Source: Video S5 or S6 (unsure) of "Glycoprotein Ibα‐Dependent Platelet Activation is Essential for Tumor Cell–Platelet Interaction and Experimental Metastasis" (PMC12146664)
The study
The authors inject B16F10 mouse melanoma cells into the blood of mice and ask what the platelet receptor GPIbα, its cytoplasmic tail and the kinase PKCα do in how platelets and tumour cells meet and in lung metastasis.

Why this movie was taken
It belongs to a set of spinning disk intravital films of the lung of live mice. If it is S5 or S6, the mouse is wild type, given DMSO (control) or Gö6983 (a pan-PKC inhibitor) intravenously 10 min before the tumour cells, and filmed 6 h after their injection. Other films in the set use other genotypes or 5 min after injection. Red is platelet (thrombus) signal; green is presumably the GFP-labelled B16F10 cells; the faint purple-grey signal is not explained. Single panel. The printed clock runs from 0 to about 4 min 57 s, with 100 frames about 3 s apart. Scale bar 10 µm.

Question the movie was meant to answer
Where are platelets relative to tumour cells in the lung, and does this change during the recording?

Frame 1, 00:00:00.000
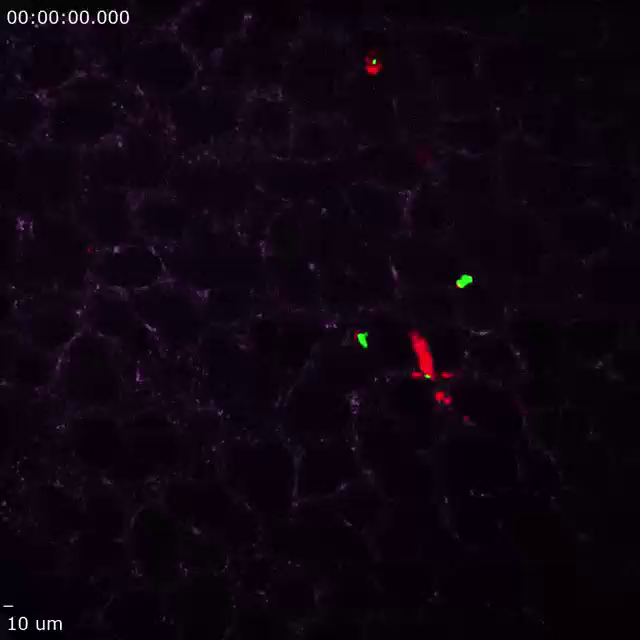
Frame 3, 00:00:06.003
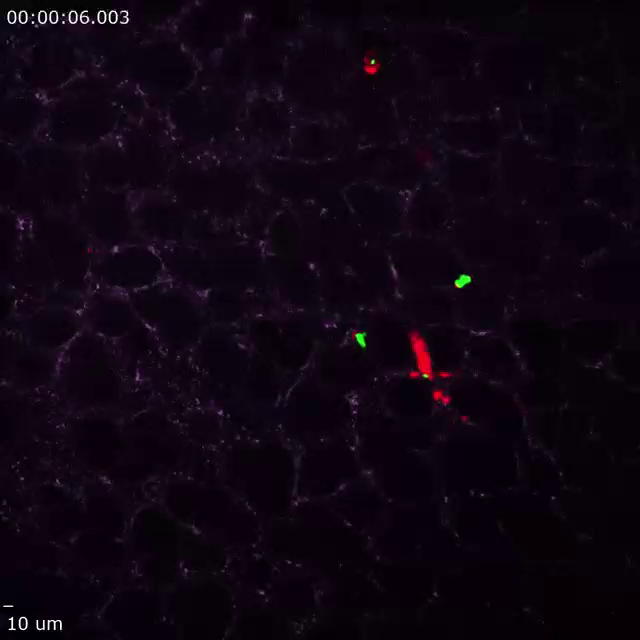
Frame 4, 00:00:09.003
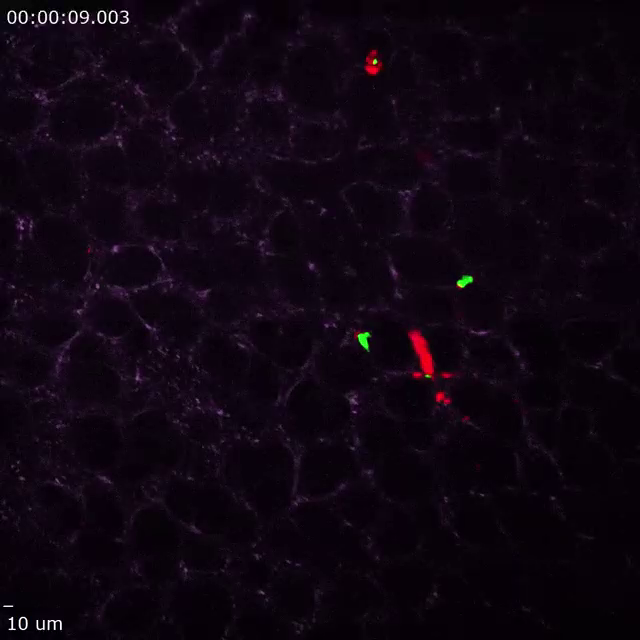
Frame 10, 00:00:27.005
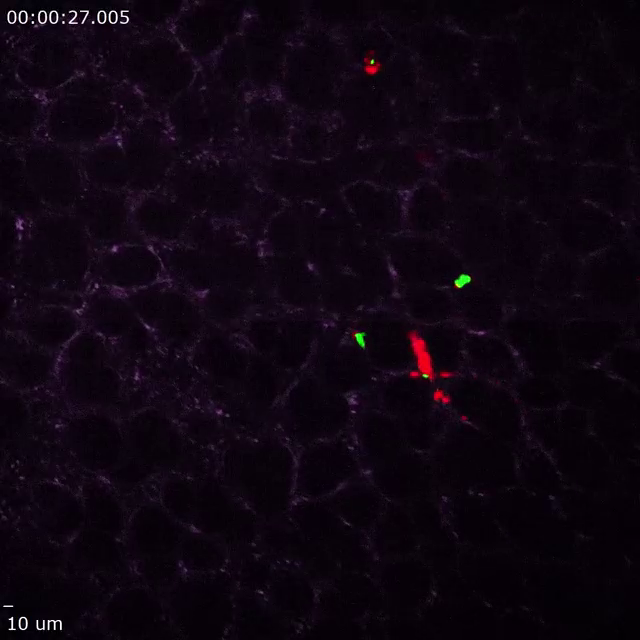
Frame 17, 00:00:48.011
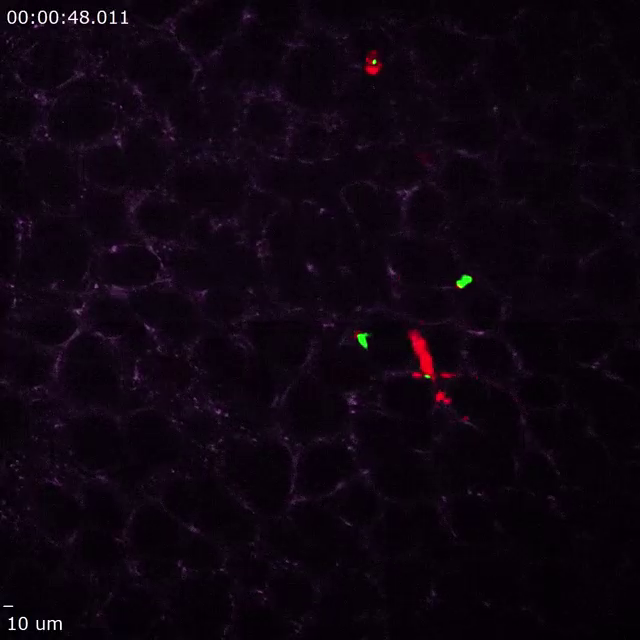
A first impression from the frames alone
Compact platelet specks stop on septa for tens of seconds and then vanish while the large tumour-associated masses do not turn over. Seen in the frames: specks appear or vanish within one three-second step while nearby walls stay in view, with stays of roughly 20 to 40 seconds in the followed cases. The rod and clumps neither gain nor lose visible material. Inference: two attachment states coexist in one field, brief reversible capture on capillary walls and settled aggregates. The brief stops could be GPIbα- or VWF-like tethering, squeezing past leukocytes, or normal lung transit. If the dwell time depends on GPIbα or PKC, it could be a more sensitive readout than aggregate size, which barely changes in five minutes.

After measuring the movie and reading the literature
Platelet specks pause briefly in living mouse lung
In one film of the lung of a mouse given melanoma cells, small platelet-labelled specks stopped at 16 places away from the tumour cells, at 14 of them for about ten seconds to two minutes, while the large platelet clumps kept their size.

The tests that would settle this are not available: there is no uninjected lung, no plasma or identified leukocyte label, no fast sampling, and the files cannot be matched to conditions. What follows is therefore a claim about one film.

In it, compact red-only specks appear on or near lung septa, stay put and leave. Those more than 40 px from tumour cells or lasting red masses occupied 16 sites; at 14 of 16 the longest stay was at least three frames, with a median of about 42 s and a range of about 3 to 135 s. Seven of 16 fall in 21-42 s, close to the reader's estimate, and six last longer. Several switched on and off within one 3 s step. The same tracker found no far track in the blue channel of this film. Seven of ten tested sites lay on clearly bright septal signal.

Several measurements speak against a simple reading. Apparent motion is small by one measure (0.4 px) but reaches 2.2 px by another. Inverted peaks were as common as red ones at most thresholds in a crude noise count. Compression freezes many pixels, although speck patches kept changing, so durations are approximate. Four of 16 sites were reused. Walls nevertheless stayed recognisable at nine of ten sites.

The rod and clump kept their area within about ten percent. Net stability does not exclude exchange. A speck near the clump stayed from frame 44 almost to the end, so stays form a spread rather than two clean states.

The repeat is weak. One slow film, s010, had 59 far tracks but at only 15 sites, ten of them reused, with motion up to 4.2 px. Film s008 had one, and in s005 the blue control failed.

The likeliest account is brief lodging or tethering of single platelets or tiny aggregates; the anti-GPIbbeta label makes platelets the expected source. Passive slowing, platelet-bearing leukocytes and residual motion remain open, and GPIbalpha, VWF or PKC dependence is untested.

The paper's SDIM Figures 2, 3, 5 and 6 and the passages read give summed thrombus fluorescence and tumour area, not specks or dwell. Brief platelet touchdown, with a 30 s stationary criterion, was described in untreated mouse liver in 2011. What remains is a lung example of known platelet behaviour.

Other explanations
1. Platelet-bearing leukocytes pausing (about 12%): fits tens-of-seconds stops; no identified leukocyte marker, neither shown nor excluded.
2. Passive slowing or intermittent flow in a ventilated, partly obstructed lung (about 10%): fits abrupt exits; flow unmeasured.
3. Axial or lateral motion, focus or codec effects on fixed red spots (about 9%): favoured by 2.2 px motion and by reused sites (4 of 16 here, 10 of 15 in s010), and by the low tissue correlation at (537,625); against it are unchanged walls at 9 of 10 sites and no far blue tracks. Faint long tracks (peak 16-20) are least safe.
4. Emboli shed from the thrombi (about 4%): rod and clump lose no net area; small pieces would be missed.

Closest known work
Nearest, PMC3176312 (opened, passages): spinning disk film of mouse liver; platelets in untreated mice briefly touch sinusoid walls or neutrophils and release; adherent means stationary >=30 s. Same: reversible pauses, dwell cut-off. Differs: liver and LPS, no tumour cells; there, untreated platelets almost never stay adherent, whereas many stays here pass 30 s. What is left as new is a lung, 6 h post-melanoma example in one film.
PMC8632260 (opened, passages): dynamic platelet-neutrophil aggregates in influenza mouse lung; no single-speck dwell in the passages.
PMC5333841 (opened, passages): B16 arrest in mouse lung depends on GPIIb; follows tumour cells.
PMC8086046 (opened, passages): platelet rolling and adhesion filmed in cremaster because lung is unstable.
PMC10906226 (not opened, listing): platelet-rich aggregates forming in lung.
PMC3382782 (not opened, abstract): GPIb-VWF starts transient platelet adhesion.

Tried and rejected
Counting tracks as events: rejected, since 21 far tracks are 16 sites here and 59 are 15 sites in s010. The blue control failed in s005 (25 tracks, 21 far). A sign-inverted peak count matched or exceeded red in most thresholds; it kept septa and green halos, so it is reported but is not a clean noise estimate. Site-maximum traces near the rod are contaminated by the rod edge. Tracks in s005 near thrombi look like thrombus fragments. One tracker run returned nothing and one stopped early. Comparing conditions: rejected, one film each, file-to-condition match unknown.

